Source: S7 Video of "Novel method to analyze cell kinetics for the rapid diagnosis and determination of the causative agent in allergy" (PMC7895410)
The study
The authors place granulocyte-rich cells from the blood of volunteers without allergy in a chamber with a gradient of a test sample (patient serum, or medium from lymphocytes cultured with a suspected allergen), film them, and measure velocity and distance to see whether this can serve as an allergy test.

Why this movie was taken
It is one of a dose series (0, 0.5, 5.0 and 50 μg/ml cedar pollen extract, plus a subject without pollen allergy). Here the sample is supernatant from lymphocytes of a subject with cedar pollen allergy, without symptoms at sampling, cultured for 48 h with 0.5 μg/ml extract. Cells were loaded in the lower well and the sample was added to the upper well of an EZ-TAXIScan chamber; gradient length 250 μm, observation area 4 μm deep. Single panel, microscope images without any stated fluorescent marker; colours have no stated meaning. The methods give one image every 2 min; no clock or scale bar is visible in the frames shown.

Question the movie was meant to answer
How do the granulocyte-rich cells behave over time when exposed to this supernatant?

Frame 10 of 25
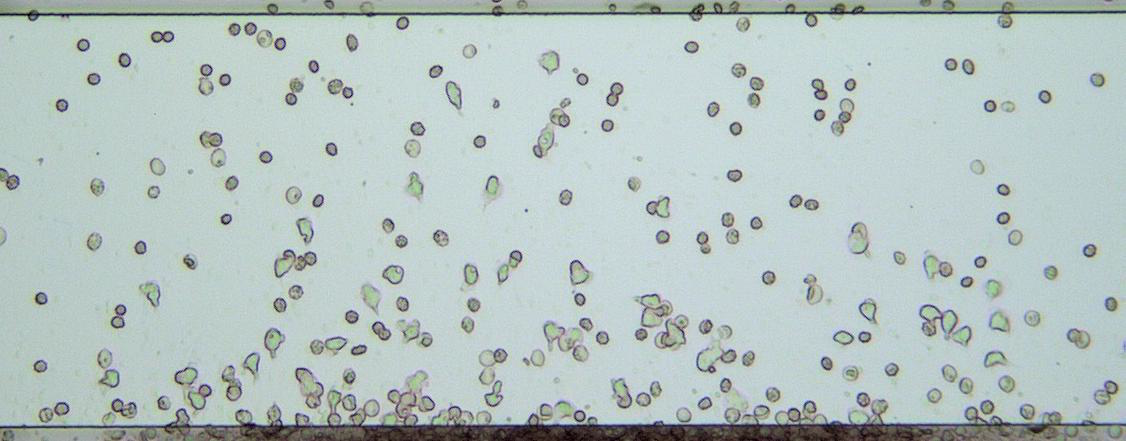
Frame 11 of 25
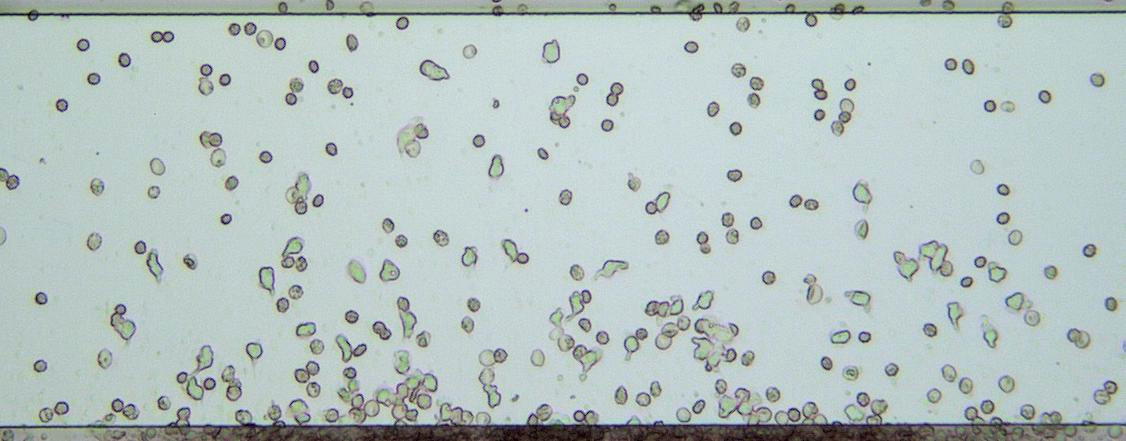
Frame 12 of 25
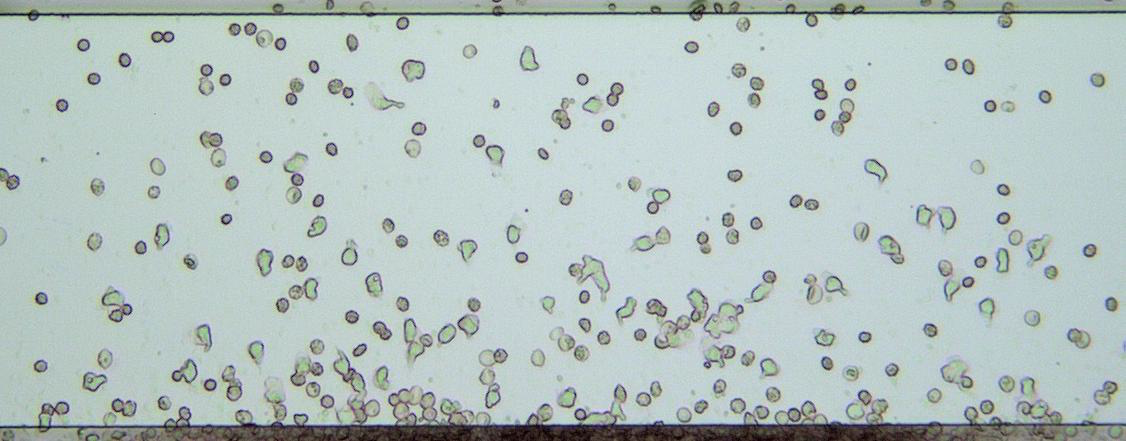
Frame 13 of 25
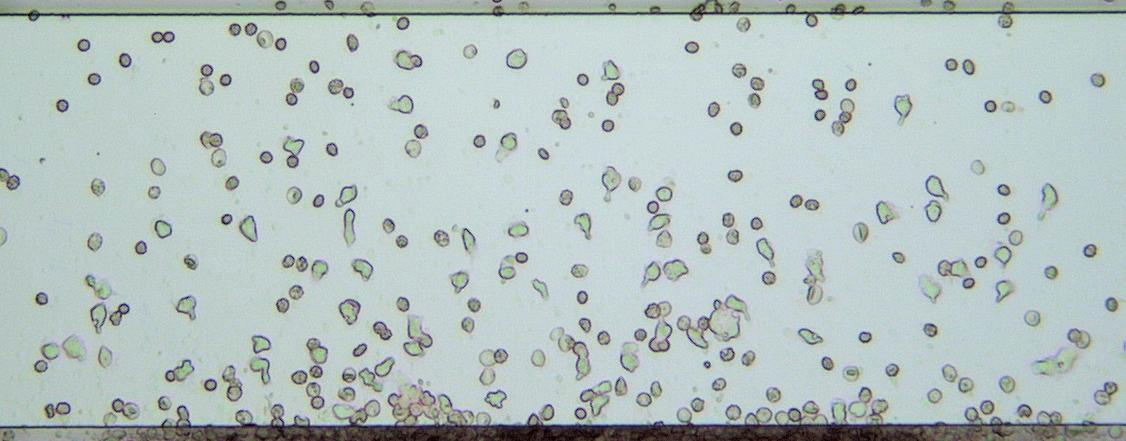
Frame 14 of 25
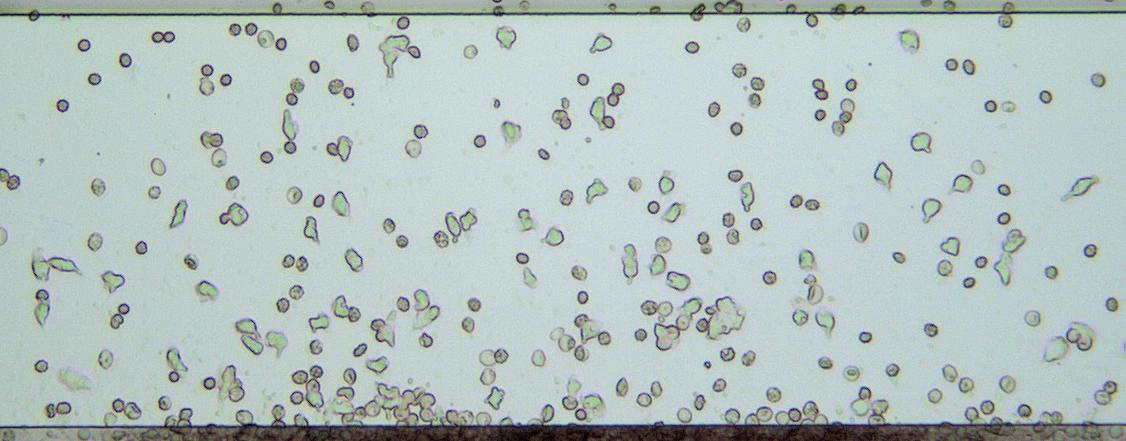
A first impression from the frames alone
A stationary broad body assembles where several crawlers lay and ends as a petal-like rosette. Frames: separate outlines crowd here in frames 10-16. From about frame 17 one broad, lobed sheet stays in place while its margin alternates between lobed, smooth and petal-like, and crawlers pass without joining. It covers roughly four times the area of one crawler. Established: neutrophils can aggregate by homotypic adhesion, LTB4 relay or released DNA, and monocytes can spread widely. Inference: a few granulocytes became tightly adherent or fused their visible outlines without starting a swarm. A stable but non-recruiting cluster inside a strong gradient is not explained by the background. One spread cell or a dying, swelling cell remains possible.

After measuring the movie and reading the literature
Four or five crawling blood cells stick together
While most crawling white blood cells in this film touch and part, one clump the size of four or five cells held together in a changing flower shape until the film ended, about 22 minutes at the stated frame rate; clumps that last also occur in another film of the set.

What could not be tested comes first. There is no nuclear or lineage label, cells cannot be followed singly at 2-min spacing, and nothing was blocked. Cell type, exact number and cause are therefore open, and there is one body (n=1).

Granulocytes crossing this thin chamber usually touch and separate. Here several met at the lower right of centre in frames 11-13, and from frame 14 a single lobed body lasted to the last frame. With no round cell touching it, it covers 1422-1454 px against a median of 318-331 px for one crawler, about 4.3-4.6 cells.

The first reader was right about the body, its size and its changing outline. Three points need correction. It was not fixed from frame 17: it moved about 25 um between frames 14 and 19, then stayed within about 6 um. It had its final size by frame 14. And 'passing without joining' is hardly tested, because few crawlers came near.

It is best read as a living aggregate. Separate cells are seen before it forms; one petal is walled off in frame 23 and merged in 24; five lobes end the film. In a 4-um gap one ordinary cell should not fill this outline (inference). Smooth outlines in frames 20 and 22 would suit a single cell, but borders between touching crawlers also fade in groups that later part. The pale centre suggests fronts pulling outward around packed rears or a trapped particle; that is inference.

Is it unusual? By a strict test it gave 11 detections, and other movies at most five. A looser test, run to challenge this, gave 12 here but up to 17 in S10 and 10 in S6. On viewing, the S6 case and the longest S10 case were changing neighbours, yet two S10 sites hold real long-lived, looser groups. S9 and S10 also show short-lived lobed, pale-centred groups. So lasting clumps are not special to this dose; only the compact rosette of constant size was not seen elsewhere. S10 is the subject without pollen allergy, which argues against any link to the allergen.

The parts of the paper read do not discuss aggregation; Fig 4A shows the body unremarked. Neutrophil self-adhesion and its hindrance of migration are in print (PMC4965216), as are stable clusters in swarms (PMC10777075). What is left is a single tidy example of known behaviour. A nuclear dye, a dead-cell dye and faster imaging would settle the rest.

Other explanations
1. One widely spread monocyte or giant cell: about 4%. For: smooth outline in 20 and 22. Against: several cells at the site before, petal walled off in 23, gap-volume argument.
2. True fusion: about 4%. For: internal borders vanish. Against: borders return in 23 and 25; borders also vanish in groups that part.
3. Dying or swelling cells, or a NET core, as the whole explanation: about 5%. Against: active lobes to the end, area flat from frame 14. A dead cell or debris in the centre is not excluded.
4. Chance crowding of passers-by: about 2%. For: the loose linking yields long false tracks elsewhere, such as S6. Against: in every frame 14-25 the body itself can be identified by eye, and with the stricter test it gives 11 detections while other movies give at most 5.
5. Early or aborted LTB4 swarm: overlaps with the main reading. No net growth from frame 14, but too few crawlers came near to test attraction.

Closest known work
Nearest: PMC4965216 (opened by passages). Human neutrophils self-associate (homotypic aggregation); anti-CD13 induces it and aggregated cells enter IL-8 collagen gels less; aggregation that is rapid and reversible over minutes is mentioned. Same: self-adhesion that hinders migration. Differs: antibody-induced, bulk assay, no single small cluster followed in a gradient.
PMC10777075 (opened by passages): swarming neutrophils crowd into stable multicellular clusters over bacterial particles. Same: stable clusters. Differs: target-driven, large, growing.
PMC9630475 (opened by passages): human neutrophils in EZ-TAXIScan with a uropod retraction defect; the passages returned mention no clusters.
PMC7372224, PMC6856356, PMC5437312, PMC9038224: titles and openings only, leads.
Left as new: only the single example of a compact 4-5-cell rosette of constant size in a gradient chamber.

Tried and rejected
Sustained rotation: a particle in one lobe turned -61 deg (frames 17-21) then +96 deg (21-25), read by eye, so rejected. Growth by joining after frame 14: area flat, rejected. Non-recruitment: too few neighbours. Uniqueness of long life: held with the strict test (11 against at most 5 detections) but not with the looser one (12 against up to 17). Viewed: an S8 case is passers-by over resting cells, S6 and one S10 case are changing neighbours, two S10 sites are real multi-cell groups with shifting members and dark cells. Other main-movie candidates: (660,313) is crawlers among resting cells; (834,109) is one crawler against resting round cells. A check returned no output and was rerun as a check. Areas in frames 12, 13 and 16 include neighbours.

